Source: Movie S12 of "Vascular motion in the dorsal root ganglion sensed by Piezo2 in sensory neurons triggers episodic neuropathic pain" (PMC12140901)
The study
The authors use mice with spared nerve injury (SNI: two of the three sciatic nerve branches tied and cut), a model of neuropathic pain. They image calcium in sensory neurons of the dorsal root ganglion (DRG) and study how blood vessels in the ganglion relate to neuronal activity.

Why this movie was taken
It is one of two example recordings from a whole DRG removed from an SNI mouse and kept in oxygenated artificial cerebrospinal fluid at 35–36 °C, so there is no blood flow. Sensory neurons express the calcium sensor GCaMP6s (green, brighter when calcium rises). During the recording a polished glass pipette (tip about 5 µm) is pressed on a small blood vessel. The figure legend for this movie says vessels were visualized with dextran injected into the blood before removal. Widefield fluorescence, 10x or 40x water-immersion lens; single green view. No clock, scale bar or labels are visible in the first and last frames; playback speed and time of the poke are not stated.

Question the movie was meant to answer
What, if anything, happens to calcium in the neurons in view when a small vessel is poked in the isolated ganglion, and where?

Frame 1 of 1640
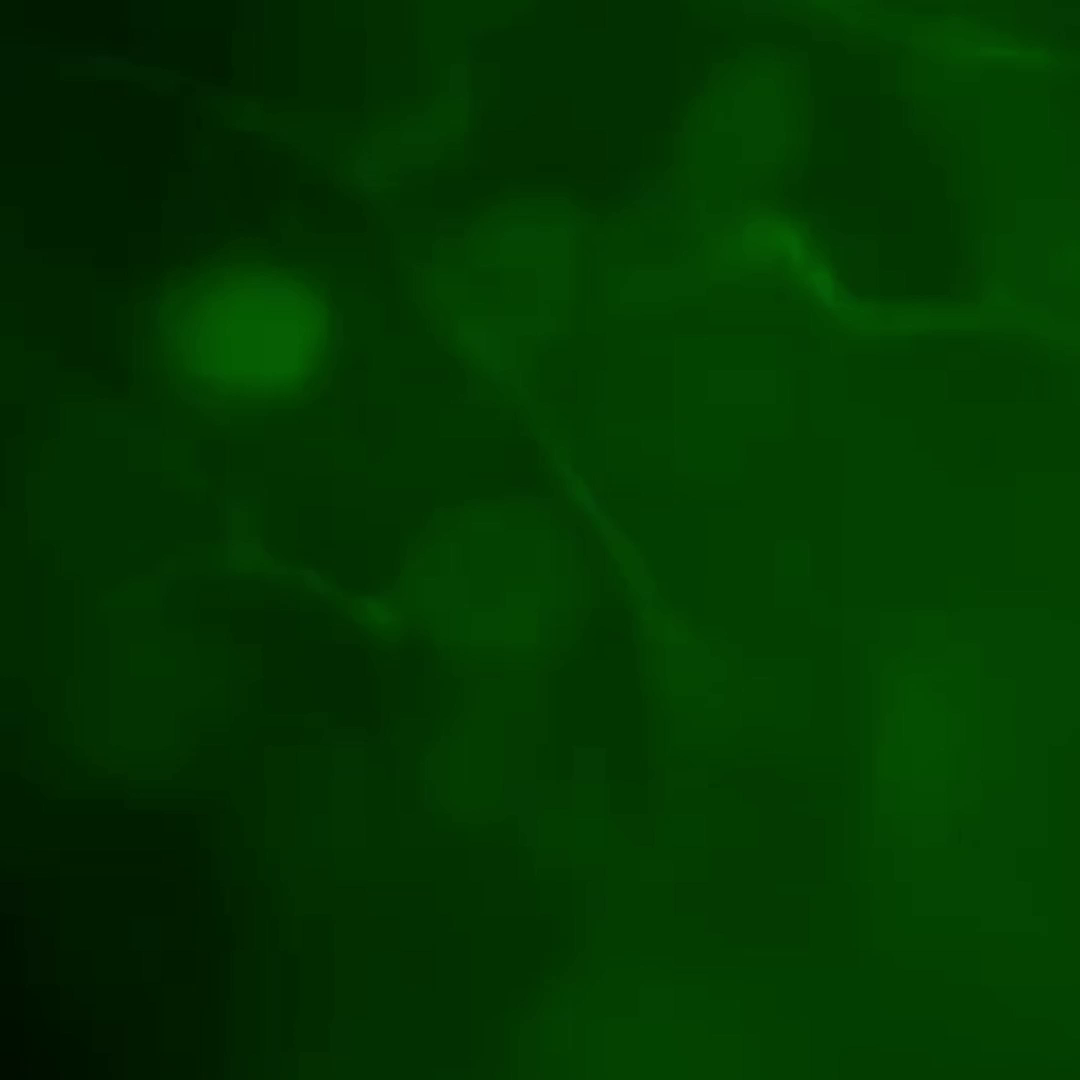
Primary sensory neurons sit in the dorsal root ganglion as round cell bodies, each wrapped by satellite glia and joined by a stem axon to the branches running to the periphery and spinal cord. Normally spikes start at the peripheral endings and the soma is largely bypassed, but after nerve injury, other work shows that some somata fire on their own. Capillaries run closely between them; here they carry no flow, so pulsation and blood-borne signals are removed. Pressing a vessel therefore asks whether local mechanical deformation alone can raise neuronal calcium, perhaps through stretch-gated channels, or through mediators released by vessel or glial cells.

At the start most somata appear to rest at low calcium: they show only as dim, rounded GCaMP6s profiles, while one neuron is clearly brighter. That cell may have higher calcium, from ongoing activity or injury, or simply more sensor; one frame cannot decide. Thin, bent strands pass between the somata, and one ends beside a large dim neuron. They are probably dextran-filled capillaries, though sensor-filled axons could look similar in this single channel. No pipette or indentation is recognisable, so this serves as a provisional baseline, with widefield haze from deeper cells blurring the soma borders.

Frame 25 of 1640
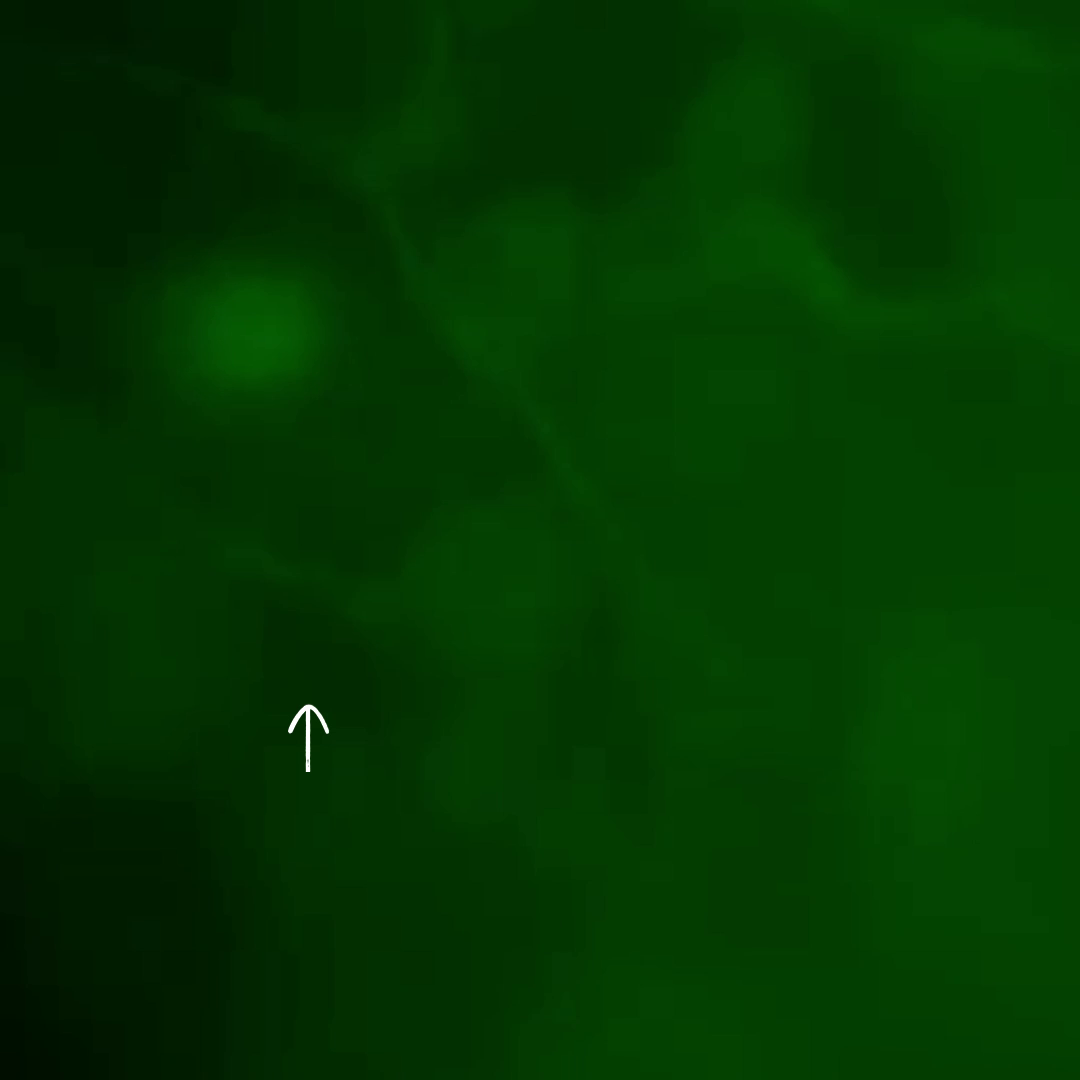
No neuron has raised its calcium yet. The somata stay at their resting GCaMP6s level, including the large dim neuron beside the short strand, which the authors' newly drawn arrow points toward, probably marking the vessel to be pressed.

What changed is the depth of tissue in focus. Late in the interval, in one abrupt step, the bright neuron lost its crisp edge and peak brightness, and the short strand and the bent strand across the field faded. Meanwhile the upper part of the long strand and its side branch became clearer. A fall in calcium would dim neurons without sharpening other structures, so the bright neuron's dimming is not evidence that it quieted.

The ganglion may have been pushed by the approaching pipette, or the operator may have refocused. The shift spans the field and no tip or local dent is visible, so contact cannot be claimed. If the pipette has touched, contact alone has not yet evoked a visible response.

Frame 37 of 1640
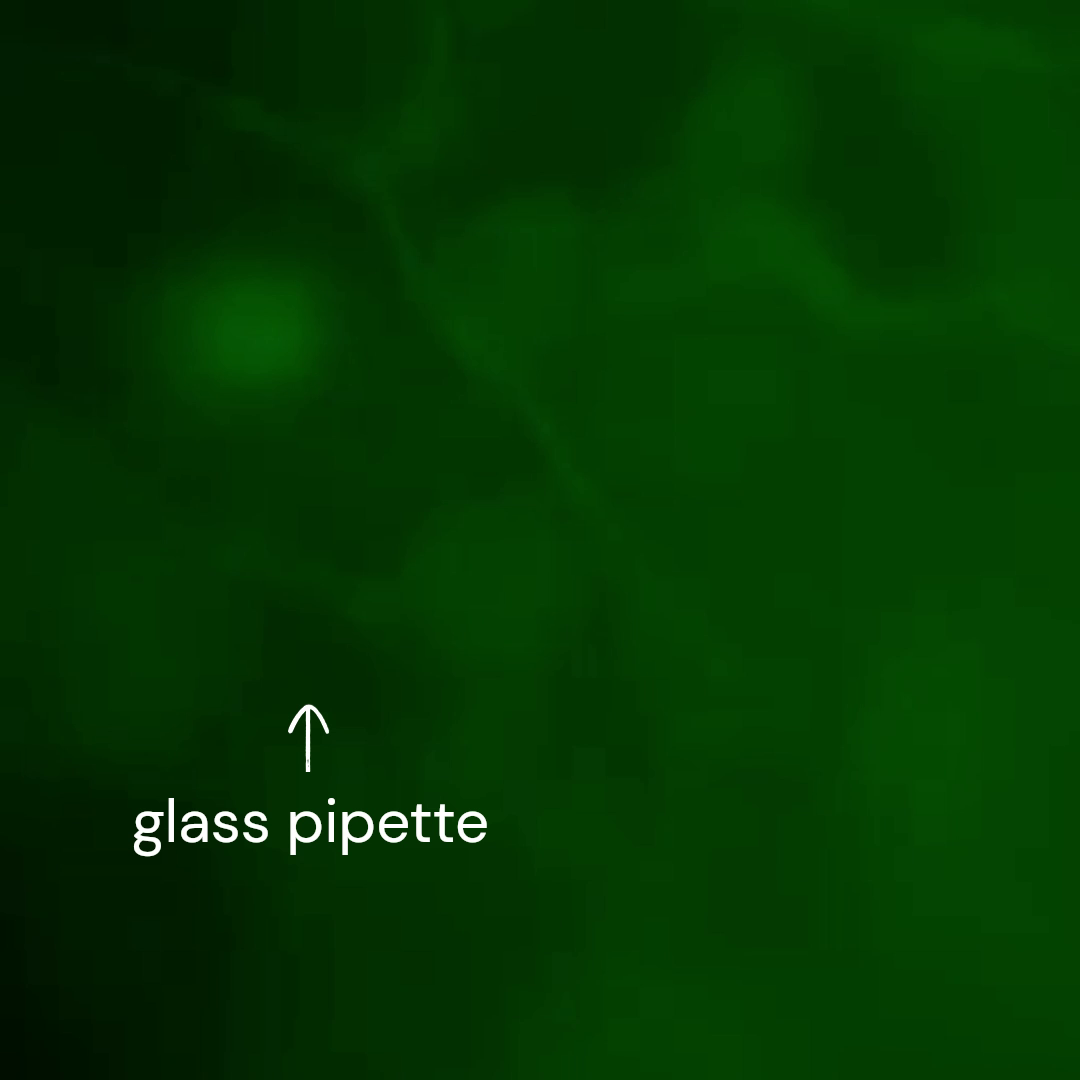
The neurons still hold their resting calcium. No soma brightens in GCaMP6s, neither the large dim one beside the short strand nor those farther away, and the already bright neuron stays steady within its blur. The new label shows that the arrow marks the glass pipette, which corrects my earlier guess that it marked the vessel; the vessel being targeted is probably the short strand just ahead of the arrow.

That strand and the faint soma borders near the pipette soften a little more, while the long strand holds its course. This may be slight local tissue displacement or defocus, but the change is too weak to prove that the vessel is being compressed. The glass carries no fluorophore, so its tip could be in contact without being seen. If it is already pressing, the force has not yet opened enough calcium entry, or released enough mediator, to give a visible response in any soma; if it is only positioned there, this is still baseline.

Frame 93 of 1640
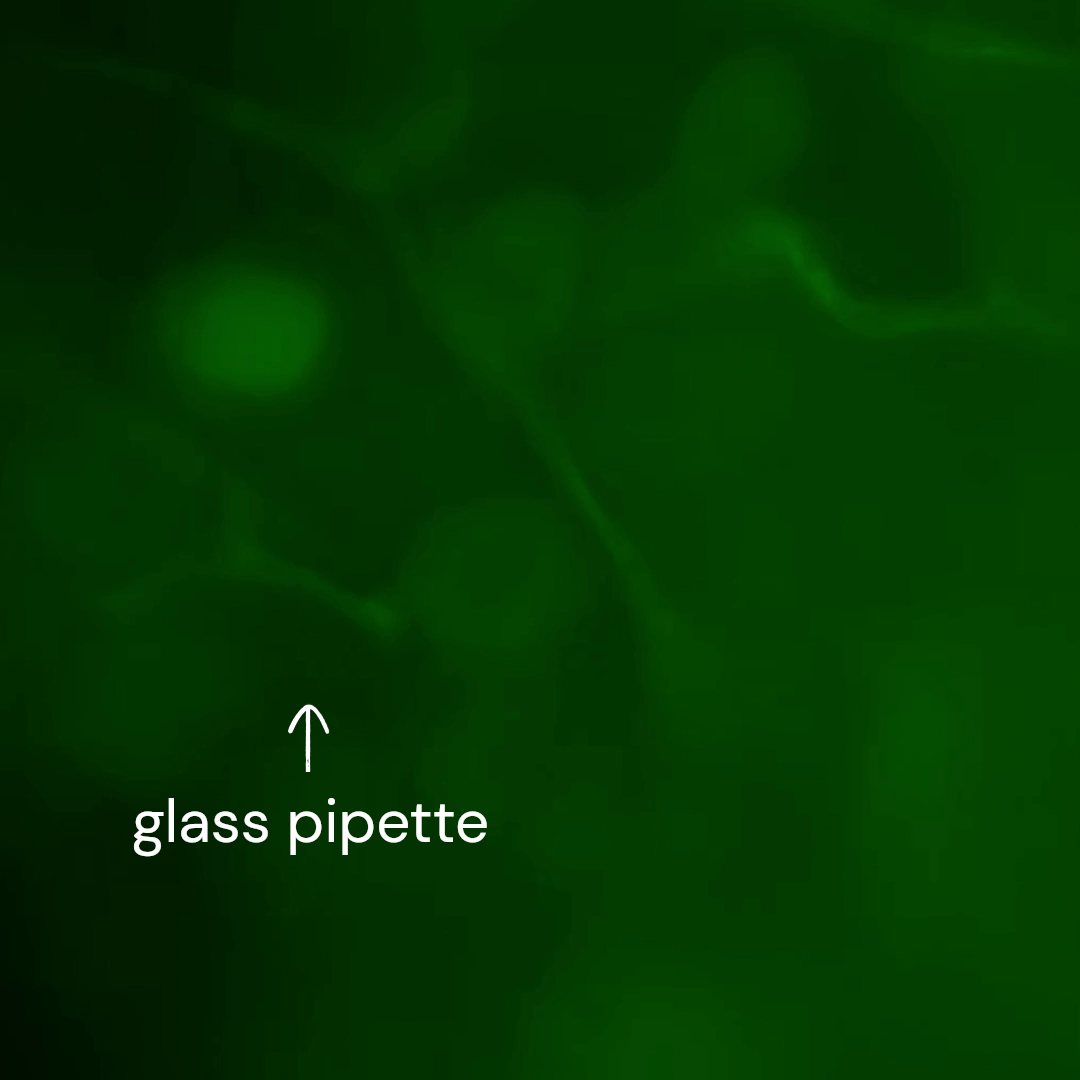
The neurons are still at rest, and the vessel bed has come back into view, so this is a cleaner baseline. Through most of the interval no soma raises its GCaMP6s signal, while a straight, oblique edge emerges and converges just ahead of the arrow, near the short strand. Too straight for a capillary or axon, it is probably the wall of the pipette being lowered, refracting the tissue's own fluorescence.

The bright neuron then abruptly regains its crisp outline and brightness, together with the large dim neuron's border and the strands across the field. A calcium rise would not sharpen vessels and somata together, so this is a return of focus and supports the earlier reading that the bright neuron never quieted.

The short strand now shows a side branch and runs unbroken to the large dim neuron, with no obvious dent or leak. The pipette edge shows only while the tissue is blurred and disappears as the vessel sharpens, so the glass most likely still hangs above the vessel rather than touching it. These quiet neurons therefore probably report rest before contact.

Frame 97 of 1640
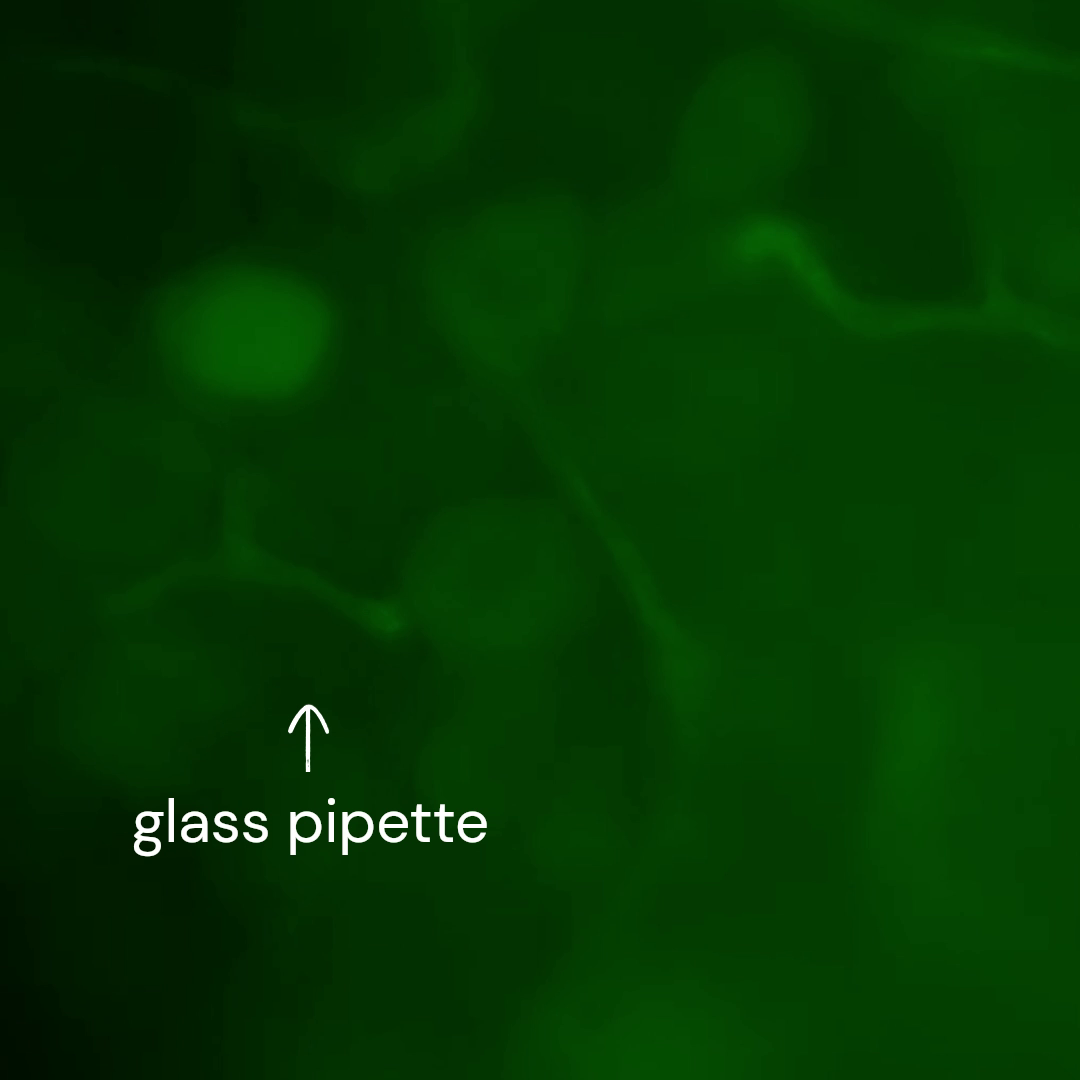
The neurons remain at resting calcium; only the depth in focus has moved again, slightly further in the same few frames. The bright neuron looks fuller and more even, but the short strand's side branch and far arm sharpen with it while the upper part of the long strand fades. Structures gaining and losing clarity together point to refocusing or a small tissue shift, not to calcium entering that cell. The large dim neuron at the strand's end does not brighten.

The new plane also brings out a dim soma whose tapered pole seems to run into the long strand, as a stem axon would. However, the strand was earlier seen continuing past that soma, so a capillary passing beside or over it remains more likely.

The short strand forms an unbroken branch point, as expected of a capillary, with no visible dent or dextran leak. There is still no sign that the poke has begun.

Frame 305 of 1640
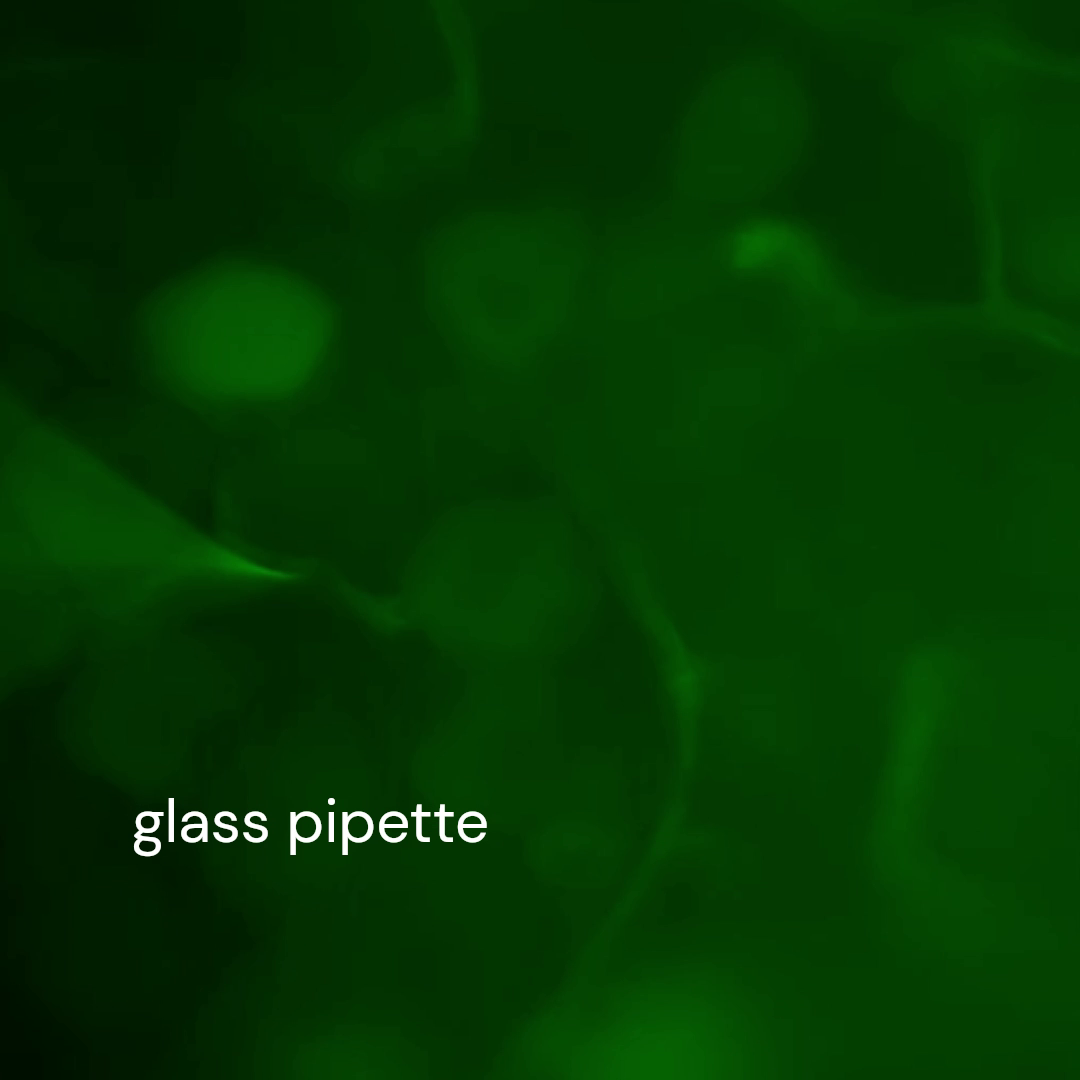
The pipette has now reached the short presumed capillary, but the neurons have not answered with calcium. The glass taper advances until its tip overlies the strand just beyond its branch point, supporting the earlier reading of the oblique edge as the pipette wall. The tip glows briefly, probably from gathered fluorescence, while the strand fades; the strand then reappears slightly kinked at the tip. That suggests light contact or pressing, though defocus could mimic it, and no dextran leak is visible.

The large dim neuron at the strand's end stays at resting GCaMP6s, with a darker centre that is probably its sensor-poor nucleus. The bright neuron looks broader and a distant soma brighter, but nearby vessels sharpen with them, so a deeper focal plane is the likelier cause. If force is reaching the vessel, it is still below what evokes a visible response.

Refocusing also shows the long strand running past the tapered soma to join another strand, which favours a capillary over a stem axon.

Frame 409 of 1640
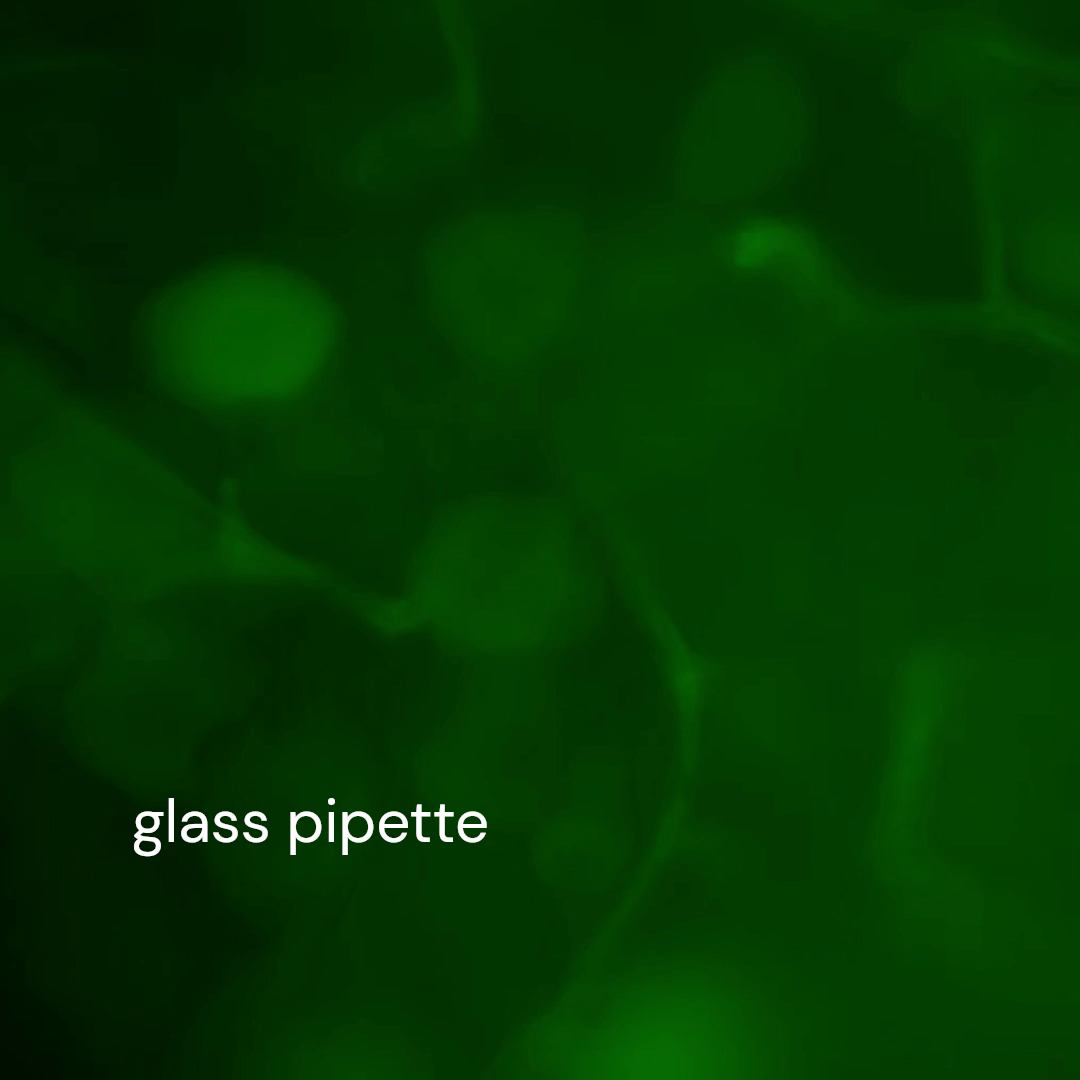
The large neuron at the end of the presumed target capillary raises its calcium, the first response to follow contact by the pipette. Its GCaMP6s signal stays flat through most of the interval, begins to rise about 75 frames after the tip glow has gone, and ends roughly a tenth higher across the whole soma, with its dark centre filled in. The bright neuron, the triangular soma and the vessels hold steady over that rise, so neither a field-wide brightening nor refocusing explains it.

The lag behind tip contact could reflect slow calcium entry, store release, or a mediator from vessel or glial cells; spontaneous firing in injured ganglion is equally possible, and the frames cannot separate these. A blurred, deep soma at the edge of view, beside the far end of the long strand, also brightens slowly throughout. That may be a gradual calcium rise, though slow drift in depth is not excluded for so blurred a cell.

The glow at the tip disappears early and the strand regains a smooth branch point, so the kink I noted was reversible bending or distortion through the glass. The strand remains continuous, without visible leak. The glass wall remains in view, but continuing pressure cannot be confirmed.

